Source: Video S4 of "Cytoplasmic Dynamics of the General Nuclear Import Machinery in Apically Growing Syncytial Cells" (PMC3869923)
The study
The authors tag the importin-β1 homologue KapB and the importin-α homologue KapA with fluorescent proteins in living hyphae (multinucleate, tip-growing cells). They examine where these proteins are in the cell, how they behave over time, and what role the cytoskeleton and motor proteins have.

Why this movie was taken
To compare KapB with RabA, the Rab5 homologue used as a marker of early endosomes. The haploid strain carries KapB::GFP and mCherry-tagged RabA, the latter driven by the ethanol-inducible alcA promoter (the caption title says mRFP, but the text and the rest of the caption say mCherry). No drug or motor mutation is described for this movie. The two channels were recorded strictly simultaneously with a dual-view system. Three stacked panels show the same field: top, KapB::GFP (grey); middle, RabA::mCherry (grey); bottom, merge, KapB green and RabA magenta. The printed clock is in seconds, 00:00 to 00:14, over 50 frames (about 0.3 s apart, worked out from the clock). No scale bar is visible in the frames.

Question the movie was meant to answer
How do the positions and behaviour of the KapB and RabA signals compare over time?

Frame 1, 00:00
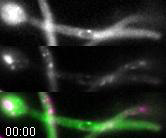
Hyphae of *A. nidulans* are multinucleate tubes that grow at their tips, so proteins and organelles have to be distributed over long distances. KapB, the importin-β1, normally carries cargo through nuclear pores with the adaptor KapA. RabA marks early endosomes, which in this fungus are known to run along microtubules in both directions, driven by kinesin and dynein. With both channels captured simultaneously, the movie can test whether KapB structures travel with endosomes or independently.

At the start, most KapB fills the cytoplasm of the swollen, probably conidial, cell body and the hyphae. In the horizontal hypha it also outlines an oval with a darker interior and one intense spot on its edge. This is probably a nuclear envelope with KapB concentrated at one site, though a vacuole is not excluded. RabA is organised differently: discrete puncta, presumably endosomes, lie in the crossing hypha and toward the end of the obliquely running one, while the horizontal hypha has little signal. The RabA mass in the swollen cell may be clustered endosomes or accumulation from alcA-driven expression. The KapB spot has no equally bright RabA counterpart, but overlap in the thick cell body and where hyphae cross is not evidence of association. One frame cannot reveal motility.

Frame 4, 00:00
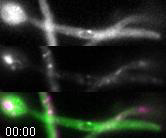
RabA endosomes are already redistributing within about a second, while the KapB spot stays on the edge of the oval compartment. In the obliquely running hypha, the separate puncta near its RabA-rich end give way to a streak further back along the same hypha. This fits one or more endosomes running away from that end, probably on microtubules. Identity is uncertain at 0.3 s per frame, and the streak could be a moving endosome blurred during exposure or several in line. Direction alone cannot assign the motor without knowing microtubule polarity.

Other RabA structures hardly move: the brightest punctum in the crossing hypha, the accumulation at the oblique hypha's end and the large mass in the swollen cell persist, so mobile and static pools coexist. In the horizontal hypha, one faint RabA signal near the oval is lost, but another stays beside the KapB spot in all four frames. It could be an endosome paused at the oval's edge, or one lying above or below it. The KapB spot itself behaves as though anchored, perhaps at the nuclear envelope, and less distinct KapB structures could still move unseen against the cytoplasmic signal.

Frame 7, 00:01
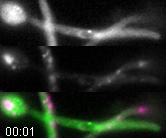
RabA endosomes keep moving while KapB stays put, and one that had been parked now sets off: the brightest punctum in the crossing hypha. It creeps along the hypha, then within about 0.3 s gives way to a stretched signal further from the junction, while a separate diffuse RabA patch appears on the other side, near where the hyphae cross. A pause followed by a sudden run would fit motor engagement on a microtubule, but the punctum may have split, or a second endosome may have arrived.

In the swollen cell, a faint RabA strand shortens into the large mass, probably endosomal material joining it. The oblique hypha's streak resolves into a punctum with little net displacement, so continuous travel away from the end is not supported.

The faint RabA punctum beside the KapB spot holds its place for most of this second, then fades or leaves, yet the spot remains bright on the oval's edge. An endosome may have paused there, but its departure does not carry the KapB structure away.

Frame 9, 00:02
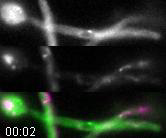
RabA endosomes rearrange again within about 0.6 s, while KapB's bright spot stays fixed on the oval's edge. In the crossing hypha, the stretched RabA signal keeps running away from the junction, nearly one and a half hyphal widths in this time, and approaches the edge of view. Another punctum close to its path does not move, so a running endosome and a parked one share the same stretch of hypha. The diffuse patch near the junction is lost, perhaps because it also ran off or left focus.

In the oblique hypha, the resolved RabA punctum shifts slightly toward the RabA-rich end, then a streak joins it on that side, so material now lies between the two. The streak is slightly longer than the hypha is wide. One fast endosome blurred during a frame could nearly account for that, given how far the crossing hypha's RabA moves per frame, but several in line are also possible. Its direction is unresolved.

A fresh RabA streak also appears in the outer horizontal hypha, with no matching KapB streak, so these endosomes carry no detectable KapB concentration. The swollen cell's RabA mass persists.

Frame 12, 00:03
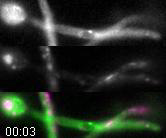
RabA endosomes now show directed runs in both outer hyphae. In the oblique hypha, the streak retreats progressively from the RabA-rich end toward the junction, covering about two hyphal widths in roughly 0.9 s. Such steady, fast progress is hard to explain by diffusion and fits motor-driven transport along microtubules. This resolves the direction I left open: this RabA material travels away from the end. The pool at that end also stretches rearward, perhaps as other endosomes start out.

In the horizontal hypha, a RabA punctum advances toward the hypha's rounded end, so it may be running the opposite way, although motor identity remains unknown. When it nears that end, a small KapB spot appears at the same place, the first exception to my earlier view that the endosomes here carry no detectable KapB. A single coincidence could be chance overlap, so shared movement in later frames is the test.

KapB's bright spot stays anchored on the oval, without a RabA counterpart.

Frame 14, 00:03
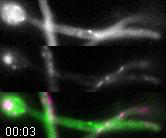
A second RabA endosome now leaves the oblique hypha's end, following the first group in the same direction. The rearward extension of the end pool detaches as a short streak, then resolves into a punctum with a tail, travelling more than one hyphal width in about 0.6 s while the pool behind it dims. Successive departures at similar speeds suggest a shared motor and perhaps a shared microtubule track. Ahead of it, the leading streak separates into a punctum that lags and a streak that continues, supporting several endosomes in line. This streak heads toward the lower arm beyond the horizontal hypha, so the oblique hypha may cross that hypha instead of branching from it.

In the crossing hypha, a diffuse RabA signal comes the other way out of the part beyond the junction and moves through it, more than one hyphal width in about 0.6 s, toward RabA already waiting on the near side. Directed runs therefore occur in that hypha too.

The small KapB spot near the horizontal hypha's end disappears while patchy RabA remains there, so no shared movement is established. The KapB spot by the oval looks smaller and the outline less distinct, perhaps from a focus change, but it stays in place as endosomes run.

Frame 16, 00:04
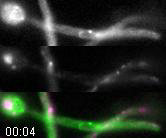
RabA endosomes complete a passage through the junction while others stall, so transport here comes in runs and pauses. The leading streak continues into the lower arm and reaches the edge of the view, strengthening the case that the oblique hypha crosses the horizontal one. No matching KapB streak accompanies it. The second departure resolves into two puncta: the front one gains about half a hyphal width, then holds position for about 0.3 s, while the fainter one stays behind. This suggests separate endosomes that may have momentarily lost productive motor engagement.

In the crossing hypha, the RabA that came through the junction stops less than one hyphal width from another punctum. That punctum then brightens where it is while the arrival becomes a diffuse tail. Endosomes gathering at one place explain this well, although movement into focus or fusion could add to it.

KapB's oval outline becomes sharp again with its spot still in place, supporting a focus change rather than earlier loss of the structure. That persistence fits a spot held at a probable nuclear envelope, independent of endosome traffic. Near the horizontal hypha's rounded end, a faint KapB spot again coincides with RabA for one frame, closer to the tip than before.

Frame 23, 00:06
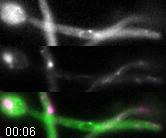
RabA endosomes in the oblique hypha now move both ways, and a close meeting ends without fusion. The front punctum goes back toward the RabA-rich end, becomes unresolved from the rear one for about half a second, then two puncta reappear near their original positions. The simplest reading is a reversal and return, probably from switching between opposing motors, although the two may have exchanged places. A streak then links the front punctum to the end pool, consistent with further traffic on that route.

In the inner horizontal hypha, faint RabA dots give way to a thin line much narrower than the hypha, suggesting several endosomes sharing a track. In the crossing hypha, the diffuse RabA tail is lost as the bright punctum becomes compact and stops, favouring clustering, though focus remains possible.

KapB's main spot stays on the oval, and a second, smaller KapB spot now settles near the horizontal hypha's rounded end. It keeps one position for more than 1.5 s, with RabA puncta beside it that shift and change brightness. For about half a second another KapB spot lies with a RabA punctum at the very tip, and is lost before that RabA moves. KapB and RabA therefore meet repeatedly near this tip, but no shared path is resolved.

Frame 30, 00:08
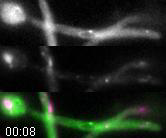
RabA endosomes in the oblique hypha part in opposite directions. One draws out into a streak running away from the RabA-rich end, then becomes compact more than one hyphal width further on and stays there for more than a second. Another runs the other way, advancing steadily by nearly two hyphal widths in about 1.2 s until it reaches the end pool, which brightens as it arrives. Simultaneous runs both ways on one route fit opposing motors, and the end pool is fed as well as emptied. RabA material ahead of the stalled endosome shifts into the lower arm and fades from view, so one endosome can stall while others probably continue.

In the outer horizontal hypha, a RabA punctum runs inward from near the rounded end, so endosomes return from there too. The inner horizontal hypha's thin line resolves into separate dots, supporting endosomes in line. In the crossing hypha, the compact punctum stretches again, so any clustering was temporary.

KapB's small spot near the rounded end keeps its place throughout while RabA beside it rearranges and departs, so it behaves as a second anchored structure and not as cargo of those endosomes. The stalled endosome lies in KapB-rich cytoplasm, without a distinct KapB spot.

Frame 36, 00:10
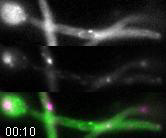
RabA endosomes scatter from the place where the oblique hypha crosses the horizontal one and then regroup there, while in the crossing hypha they gather and stop. The stalled punctum at the first site gives way within about 0.3 s to a patchy streak reaching toward the lower arm. A dot forms about one hyphal width out, holds for about half a second, then gives way to a streak and a compact punctum back near the old position. This sequence looks like a run, a pause and a reversal, although a new arrival at the crossing is not excluded.

In the crossing hypha, stretched RabA signal shortens into a brighter, compact punctum that stays for about a second, suggesting renewed clustering, though refocusing is possible. Faint RabA dots appear beside the swollen cell's mass and near its neck, so probably a few endosomes there are mobile.

KapB's main spot stays on the oval. The small spot near the rounded end holds its position until it fades at 00:10, having stayed put for about five seconds, which fits a temporary anchorage. Meanwhile a RabA punctum moves from beside it to the very tip, where a faint KapB spot now lies with it.

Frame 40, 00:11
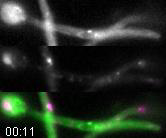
KapB now moves with a RabA endosome in the horizontal hypha. A small KapB spot and a RabA punctum sit together at the rounded end, then leave it together and travel inward by about one hyphal width in under a second, overlapping as the RabA draws out into a streak. This is a resolved shared path, beyond a coincidence in one frame. Much brighter RabA puncta elsewhere show no comparable KapB spot, so leakage between the channels is an unlikely cause. A patch of KapB is probably riding on this endosome, or on the same motor and track, though the spot is only slightly brighter than the cytoplasm and this is one event.

In the oblique hypha, a RabA endosome at the crossing again runs back toward the RabA-rich end, covering about one and a half hyphal widths in about 0.9 s, then turns compact and pauses. Diffuse RabA stays behind at the crossing, so this may be one endosome leaving a group. No KapB spot travels with it.

The end pool blurs and then sharpens, which could be regrouping or refocusing, and the crossing hypha's punctum stays parked. KapB's main spot stays on the oval, so anchored and mobile KapB structures coexist.

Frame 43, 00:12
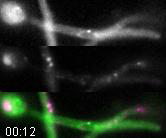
RabA endosomes in the crossing hypha separate after their pause. The parked punctum lengthens along the hypha, then within about 0.3 s resolves into two dimmer puncta less than one hyphal width apart, and these hold their places into the next frame. This favours a temporary cluster of at least two endosomes over fusion, although division of one endosome could look the same. The pair stops almost at once, so one member was probably pulled only a short distance before its motors disengaged or met opposition.

In the horizontal hypha, the RabA endosome that left the rounded end keeps running inward, and the faint KapB spot keeps pace for about another 0.3 s before it sinks into the cytoplasmic signal. Their shared run thus extends further, though whether KapB detaches or only becomes undetectable is unclear.

In the oblique hypha, the endosome that ran toward the RabA-rich end now creeps back toward the crossing, covering only about a third of a hyphal width in 0.9 s. Such slow drift could be a weak motor contest or passive movement with the cytoplasm. Faint RabA beside KapB's main spot brightens briefly and fades without visible travel, while the spot stays on the oval.

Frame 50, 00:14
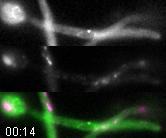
RabA endosomes converge on the crossing from the lower arm, while in the crossing hypha one visits a cluster and leaves again. At the edge of view, a RabA punctum enters the oblique hypha's lower arm and advances toward the crossing by about one hyphal width, fastest at first and then slowing beside a brightening RabA patch. This inbound run, opposite to the earlier departures, strengthens the case for two-way motor traffic, and the slowing suggests a common pausing site.

In the crossing hypha, the separated pair draws together within about 0.3 s. A smaller punctum comes in from the edge of view, reaches the pair in about half a second, lingers beside it, and then a punctum runs back to the edge. Approach, pause and departure favour loose clusters over fusion.

In the horizontal hypha, a RabA dot runs along the side of the oval opposite KapB's main spot toward the crossing, and the spot does not respond. Faint KapB brightening near the endosome from the lower arm is too brief, in KapB-rich cytoplasm, to show co-transport. KapB's main spot has kept its place on the oval throughout, independent of endosomes, whereas the small KapB patch that left the rounded end earlier did travel with RabA.

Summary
RabA endosomes redistribute through these hyphae in runs and pauses, probably driven by opposing motors on microtubules. KapB mostly fills the cytoplasm. It also outlines an oval compartment, probably a nucleus, with one bright spot on its edge that stays there from 00:00 to 00:14. Fainter KapB spots appear near the horizontal hypha's rounded end: one holds its place from about 00:04 to 00:10, and another moves inward with a RabA endosome from about 00:10 to 00:12.

RabA streaks left the RabA-rich end of the oblique hypha around 00:03, and one passed the hyphal crossing at about 00:04. Between 00:06 and 00:08 one endosome ran back into the end pool while another ran out and stalled at the crossing. Around 00:11 an endosome again ran toward the RabA-rich end, and by 00:14 another had entered from the lower arm, so traffic runs both ways. In the crossing hypha, RabA puncta gathered near 00:04, stayed largely parked until about 00:11, separated around 00:12 and regrouped, with one visitor arriving and one punctum leaving by 00:14. This favours loose clusters over stable fusion. The pool at the oblique hypha's end and the mass in the swollen cell largely persisted. The mass may be clustered endosomes or an accumulation caused by alcA-driven expression. Motor identity and microtubule polarity remain unknown.

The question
The movie gives a split answer. The prominent KapB spot and the mobile RabA endosomes differ clearly: the spot stays on the oval while RabA beside it comes and goes, including a faint RabA punctum that stayed there for about 1.5 s at the start and then was lost. Bright RabA runs in the oblique hypha carry no detectable KapB spot. Near the rounded end the two signals are related. KapB spots coincide with RabA for a frame or two at about 00:03, 00:04 and 00:05, and at 00:10 to 00:12 a KapB spot and a RabA punctum leave the tip and share a path of about one and a half hyphal widths. Brighter RabA elsewhere gives no comparable KapB spot, so leakage between channels is an unlikely cause. A minority of KapB therefore probably moves with or on endosomes, at least briefly, while most KapB is cytoplasmic or anchored. This rests on one clear shared run, and bright cytoplasmic KapB could hide others.

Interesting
1. A KapB patch travels with a RabA endosome from the tip (00:10 to 00:12). It may ride on the endosome or share its motor and track. The study's captions report that loss of kinesin-3 UncA affects KapB's cytoplasmic movement, and kinesin-3 is an endosome motor in fungi [PMC4148197], so a link is plausible. Confidence is moderate. Kymographs of many tips, randomised-channel controls, and the same pair in *uncA* and dynein mutants would test it.

2. KapB concentrates at one site on the oval's edge. A spindle pole body is the likeliest identity: the authors' caption for another KapB movie names spindle pole bodies, and that movie also has intense fixed spots beside fainter moving patches. A nuclear pore cluster or an aggregate remains possible here. Co-imaging with histone and spindle pole markers, then depolymerising microtubules, would test this. The smaller spot held near the tip for about five seconds could be tested in the same way.

3. RabA puncta gather and separate in the crossing hypha (00:04 to 00:14). They may be reversible clusters pulled apart by motors. In this fungus bright static specks of endosomal proteins have been read as late endosomes and faint mobile ones as early endosomes [PMC2884189], so the parked cluster may be more mature. Confidence is moderate, because focus changes and division could look similar. Faster volumetric imaging, motor mutants, and RabA expressed at native levels would help separate these explanations.

